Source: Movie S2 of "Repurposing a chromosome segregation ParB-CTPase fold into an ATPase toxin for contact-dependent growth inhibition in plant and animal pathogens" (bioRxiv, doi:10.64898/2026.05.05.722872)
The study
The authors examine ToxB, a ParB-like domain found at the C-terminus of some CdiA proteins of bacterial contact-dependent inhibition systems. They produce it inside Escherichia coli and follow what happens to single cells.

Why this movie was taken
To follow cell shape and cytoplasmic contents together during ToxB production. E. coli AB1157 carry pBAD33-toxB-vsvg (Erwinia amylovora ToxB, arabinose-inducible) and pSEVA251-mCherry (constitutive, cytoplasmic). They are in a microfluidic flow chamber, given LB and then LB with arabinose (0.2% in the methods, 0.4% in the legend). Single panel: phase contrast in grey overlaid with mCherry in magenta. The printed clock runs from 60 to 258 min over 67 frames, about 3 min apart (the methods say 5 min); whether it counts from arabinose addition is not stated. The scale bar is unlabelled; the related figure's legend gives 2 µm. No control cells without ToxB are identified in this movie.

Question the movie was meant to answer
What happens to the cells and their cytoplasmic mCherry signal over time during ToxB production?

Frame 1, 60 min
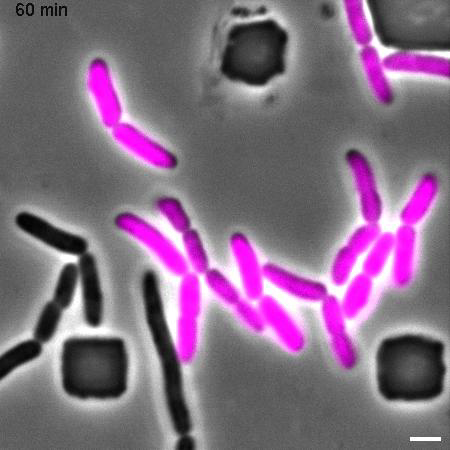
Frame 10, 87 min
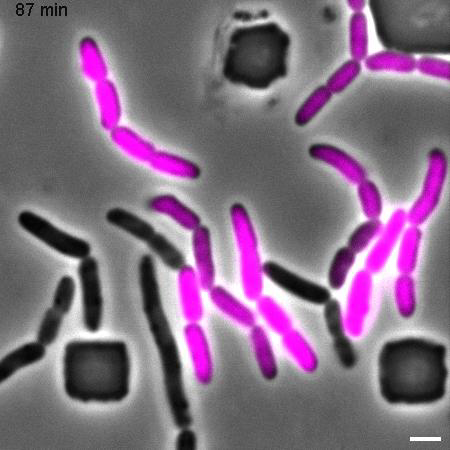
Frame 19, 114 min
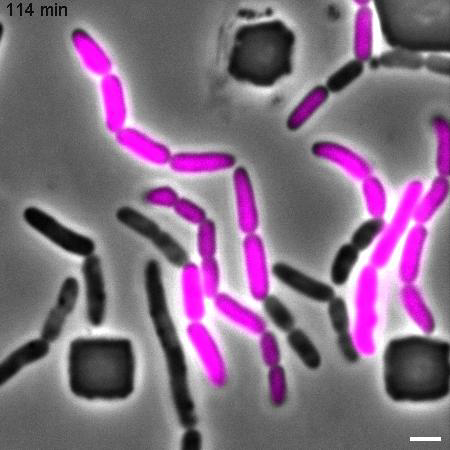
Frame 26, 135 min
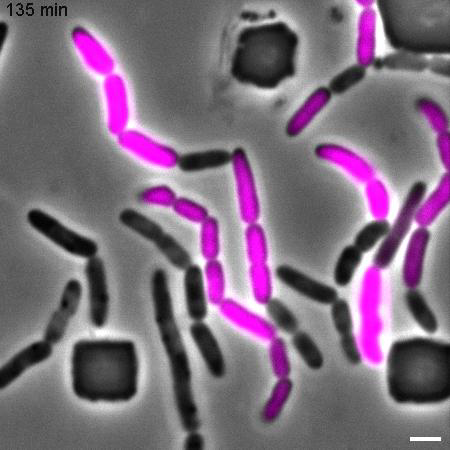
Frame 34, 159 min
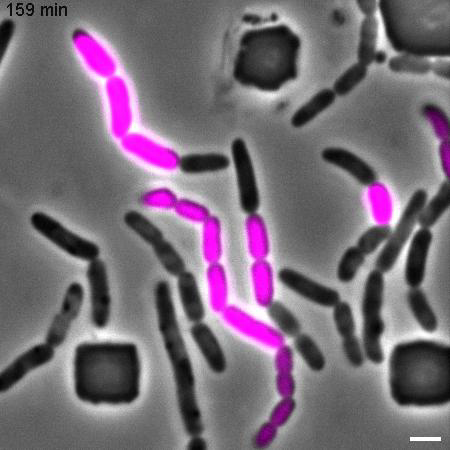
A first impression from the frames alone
Reversible shrinkage with mCherry retained, minutes to tens of minutes before protein leakage. When its partner empties, this cell becomes shorter, thinner and brighter (75 min), re-extends by 81-84, then empties by 87. The notes record similar shortening and recovery in the curved pair and the top central cell, both of which later drained. Known: small-solute or ion loss lowers turgor and shrinks a rod, while recovery needs resealing and osmolyte uptake. Inference: ToxB-associated damage may begin as small or flickering ion-permeable lesions that cells can repair before a protein-sized breach, or the partner's collapse may transmit a mechanical or osmotic shock through the junction. The background does not predict a reversible stage.

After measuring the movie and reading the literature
Three poisoned bacteria shrank, recovered, then leaked
In one movie, 3 of 37 tracked E. coli cells making the toxin ToxB abruptly lost about a fifth of their outline area while keeping their red protein, mostly recovered over several frames, and later lost that protein; the cause was not tested.

What could not be tested comes first. There is no ToxB-free control movie and no ion, voltage or small-dye signal, so neither ToxB dependence nor the mechanism can be shown.

What is seen: most cells in this movie lose their cytoplasmic mCherry without any detected warning in shape. Of 37 losses tracked back, 29 had no dip in outline area, 5 gave unreliable or poorly recovering dips, and 3 showed a clear reversible shrinkage. The index cell fell from 1060 to 871 px between frames 3 and 5, regained 1041 px by frame 9 and emptied at frame 10. The curved cell lost 19% in one frame (21 to 22), recovered by about frame 27 and emptied at 31. The top central cell lost up to 20% at frames 30-32, regained about three quarters at 33 and emptied at 34. Contraction was along the length; width changed by 2-3%. Total mCherry per cell stayed nearly constant, within display clipping. Other bright cells did not shrink on those steps (median ratios 1.00-1.04). The curved cell's sister, named by the first reader, did not shrink.

The best reading is brief turgor loss: water and small solutes leave, protein stays, and osmotic balance returns. Against a simple version, two of the three cells did not darken in phase, and when mCherry finally leaves, length falls only slowly. Resealing lesions are one possible cause. Energy failure is another, since the paper reports a lower ATP-sensor ratio after one hour (Figure 8A). A shock from the emptying partner is disfavoured: the index cell shrank one frame earlier, and the other two had bright attached sisters. Tilt would also conserve mCherry, but both poles did not blur.

The other three movies gave no clear case, in a weak test. Minutes are unreliable: movie clock and Figure S4A disagree.

The preprint does not describe or plot shrinkage or recovery in the text searched or in Figures 6, 8, S4, S6 and S8. The kind of event is known: kanamycin-treated E. coli show length oscillations tied to membrane swell-burst cycles (PMC8055701). What remains new is a possible example with an internally made CDI toxin, in three cells. A voltage dye and an empty-vector control in the same chip would decide it.

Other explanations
1) Partner collapse sends a shock (about 10%). For: the index partner empties at frame 5 and was slowly dimming before. Against: the index cell had already lost 9% at frames 3-4 while the partner was still bright and unshrunken; the other two cells shrank with attached sisters still bright.
2) Tilt out of focus plane (about 7%). It would shorten, brighten and conserve signal. Tested in a check: edge gradients at the two poles did not fall together with shrinkage (index 6.8/3.5 > 19.3/4.5; curved 8.8/2.8 > 9.1/4.5; top central 8.9/3.7 > 11.7/4.7). Neighbouring halos also affect these numbers, so tilt is disfavoured, not excluded.
3) Medium switch or focus shift (<3%): other cells did not shrink on those steps.
4) Segmentation error, division or bleb shedding (<5% for the three): shrinkage is visible by eye and mCherry total is kept.
5) A ToxB-independent trigger such as light or mCherry burden (about 15%, overlaps with turgor loss): not testable here.

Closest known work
Nearest: PMC8055701 (opened at passages). Kanamycin-treated E. coli show cell length oscillations (about 20 min period) before condensation, tied by the authors to membrane swell-burst cycles; their model uses nanometre membrane defects. Same: reversible length change before a terminal state. Differs: antibiotics, condensation as endpoint, no cytosolic CDI toxin. What is left as new is only the setting: 3 cells producing ToxB, one dip each, mCherry kept.
PMC5509375 (opened at passages): LL-37 shrinks E. coli as the envelope is permeabilised; no recovery in the passages read.
PMC3869158 (opened at passages): hypo-osmotic shock; partial GFP loss read as rupture then resealing.
PMC8372035 (opened at passages): untreated E. coli shrink about 7% in length under hyperosmotic shock and recover.
PMC11630599 (search opening only): CDI ionophore toxins dissipate membrane potential; no evidence here that ToxB does so.

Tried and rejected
Curved cell's sister: no dip. A general pre-leak stage: rejected, 29 of 37 losses show no dip. Chain-end pair (frames 38-45) as partial leak plus resealing: displayed signal falls from about 90k to 55k and then stops, but recovery is 0.1-0.44, the frame-44 outline is inflated (against frame 43 the drop is about 8%), and bright neighbours add glare. mCherry transfer between chain cells: neighbours saturated, undecidable. Flagged cells in the crowded right cluster and at the edge: unstable outlines. Movie S1 hits: mask edge, splits, draining, one unresolved. Five searches for shrinkage, recovery or resealing found no ToxB-like case.

